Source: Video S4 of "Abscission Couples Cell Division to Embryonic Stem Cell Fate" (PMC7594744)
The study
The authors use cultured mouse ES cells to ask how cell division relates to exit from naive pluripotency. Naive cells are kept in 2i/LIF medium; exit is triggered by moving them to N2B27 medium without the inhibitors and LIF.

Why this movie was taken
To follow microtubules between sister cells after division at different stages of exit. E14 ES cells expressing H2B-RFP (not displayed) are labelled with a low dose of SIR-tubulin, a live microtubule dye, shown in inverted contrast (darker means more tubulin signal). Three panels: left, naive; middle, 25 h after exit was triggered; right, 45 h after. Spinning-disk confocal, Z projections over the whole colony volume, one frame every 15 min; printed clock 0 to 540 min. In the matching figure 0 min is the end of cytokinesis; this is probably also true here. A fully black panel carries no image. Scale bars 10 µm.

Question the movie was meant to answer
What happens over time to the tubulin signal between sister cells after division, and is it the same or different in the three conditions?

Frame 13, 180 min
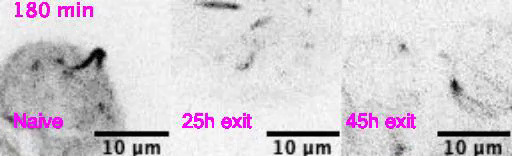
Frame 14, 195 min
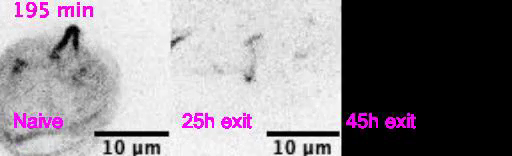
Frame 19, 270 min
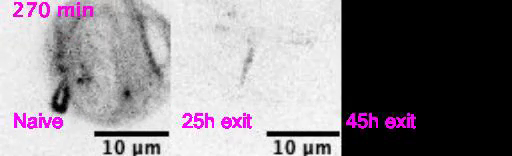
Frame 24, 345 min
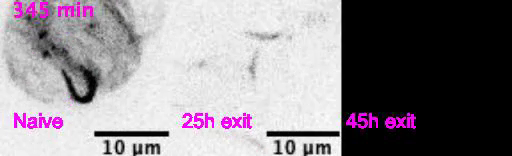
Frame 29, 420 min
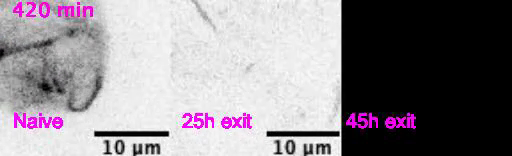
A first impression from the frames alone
Tubulin-rich foci and fibres line up toward the base of the persistent naive bridge and condense there before it thins. Seen: from about 285 min a row of foci extends from the cell interior to the base of the loop. By 345-360 min it forms a nearly continuous dense track to the neck, and by 375-390 min a thick patch sits beside the neck. The bridge signal drops at 405 min. Established knowledge: in early mouse embryos persistent interphase bridges can act as non-centrosomal microtubule organisers, and in some cultured cells a centriole moves to the bridge near abscission. Inference: the naive bridge may organise microtubules or attract a centrosome, rather than being a passive remnant. The notes treat these foci only as interphase centrosomes. Overlap in the Z projection is the main alternative.

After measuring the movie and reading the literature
Centrosome-like spots beside a naive bridge, no approach
In one naive stem-cell pair, tubulin-rich spots lie near the base of the long-lived bridge between sister cells and grow denser, but they are there before, during and after the bridge thins, so the movie gives no sign that they move to the bridge or are organised by it.

What cannot be tested comes first. The movie has no centrosome marker, no raw Z stack and no plus-end marker, so the identity, depth and cause of the foci remain open. The evidence is one naive pair measured in 19 frames.

The first reader saw something real. Tubulin-rich foci and a dense diagonal band lie by the base of the folded bridge, clearest at 345-360 min, and a thick patch remains at 375-390 min. Foci exceed local noise about 4-8 times.

The proposed approach before thinning came out against. Foci are within 1-4 um of a bridge foot in all six frames before the claimed window. Mean distance is 2.3 um before, 2.4 um within and 3.5 um after, with no difference between window and before (p=0.95) and a trend, if any, away from the bridge inside it. The condensation part is partly right: the focus is brighter in the window than before (p=0.03). But it keeps that brightness, or more, after the bridge has faded (means 160, 178, 189). Frames from one pair are not independent, so these p values only describe. Bridge fading begins by 375 min, earlier than stated, while whole-cell signal is steady.

The simplest reading is interphase centrosomes with nearby microtubules, in touching sisters seen through a projection of the whole colony with 2 um steps. The band follows the boundary of two overlapping bodies, and compact foci remain at the end. Against this reading, there are more foci than two bare centrosomes would give, the band is fibrous, and foci are close to the bridge relative to most of the cell area, although they were selected for that.

Comparison is thin. One of two naive time-lapses shows such foci; in Fig. 6F the bridge thins with asters well away. In the 45 h panel a focus stays 1.1-3.0 um from the bridge in seven of seven frames, so proximity is not special to naive cells, though general proximity is not excluded. None of three other movies opened has a suitable tubulin recording.

The source paper prints this pair in Fig. 5C and uses it to time abscission; Figs S4-S6 add nothing on foci. Live imaging in three epithelial lines found centriole movement to the bridge occasional and not essential.

Conclusion: foci near the neck are seen and become denser in this pair. Progressive recruitment is not supported, and bridge-driven organisation is untested.

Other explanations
1. A centrosome or centriole is attracted to the neck before abscission (0.10). For: foci 1-3.5 um from a foot in 8 of 8 window frames; 45 h focus 1.1-3.0 um from the bridge in 7 of 7 frames, 45-135 min. Against: no approach; in the 45 h panel the focus is nearest at 45-75 min and 2.3-3.0 um away at 90-135 as the bridge fades; in Fig. 6F the naive bridge thins with bright asters roughly 8-12 um away, by eye; in three epithelial lines such movement is occasional and judged not essential.

2. The bridge organises microtubules (0.06). For: dense band to the neck at 345-360 min; the source cites interphase tubulin bridges in early embryos. Against: brief band; foci outlast the bridge; no fan of fibres from the neck; untested by EB3 or CAMSAP3.

3. Cell-cycle change in centrosome or microtubule density, independent of the bridge (0.10). For: the rise runs through and beyond thinning; two foci joined by fibres at 540 min. Against: no DNA channel shown.

4. Display, bleaching or compression artefact (0.02): whole-cell median is steady and foci recur. Saturation limits bridge and focus grey values.

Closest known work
PMC2893098 (opened, passages): centriole movements with centrin and tubulin markers in HeLa, MCF 10A and KP-7.7 cells. Same: centrosomal foci can come near the bridge before abscission. Differs: epithelial lines, not ES cells; movement occasional and judged not essential. Left as new: only that unmarked foci lie near a persistent naive ES bridge in 1 pair.
PMC7594744 (opened; source): same pair printed, foci not discussed.
Zenker et al. 2017 (not opened; not returned by): known here only through the source Discussion.
PMC10917421 (abstract opening only): centrioles in mouse ES cells; no bridge result seen there.

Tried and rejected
First blob detection missed visible foci; its negatives were discarded and a noise-scaled threshold that finds them was used. Loop segmentation merged the band at 360 min and paths collapsed in frames 18, 19 and 23, so bridge length and integrated signal were dropped. Minimum signal on the focus-to-foot path is 93-192 at 195-270 min and 114-171 at 285-390: no new continuous connection. The 25 h panel shows no comparable persistent focus at the bridge, but its cytoplasm is faint, so absence is weak. Chance-proximity is biased by selection of near foci and is not used for attraction.

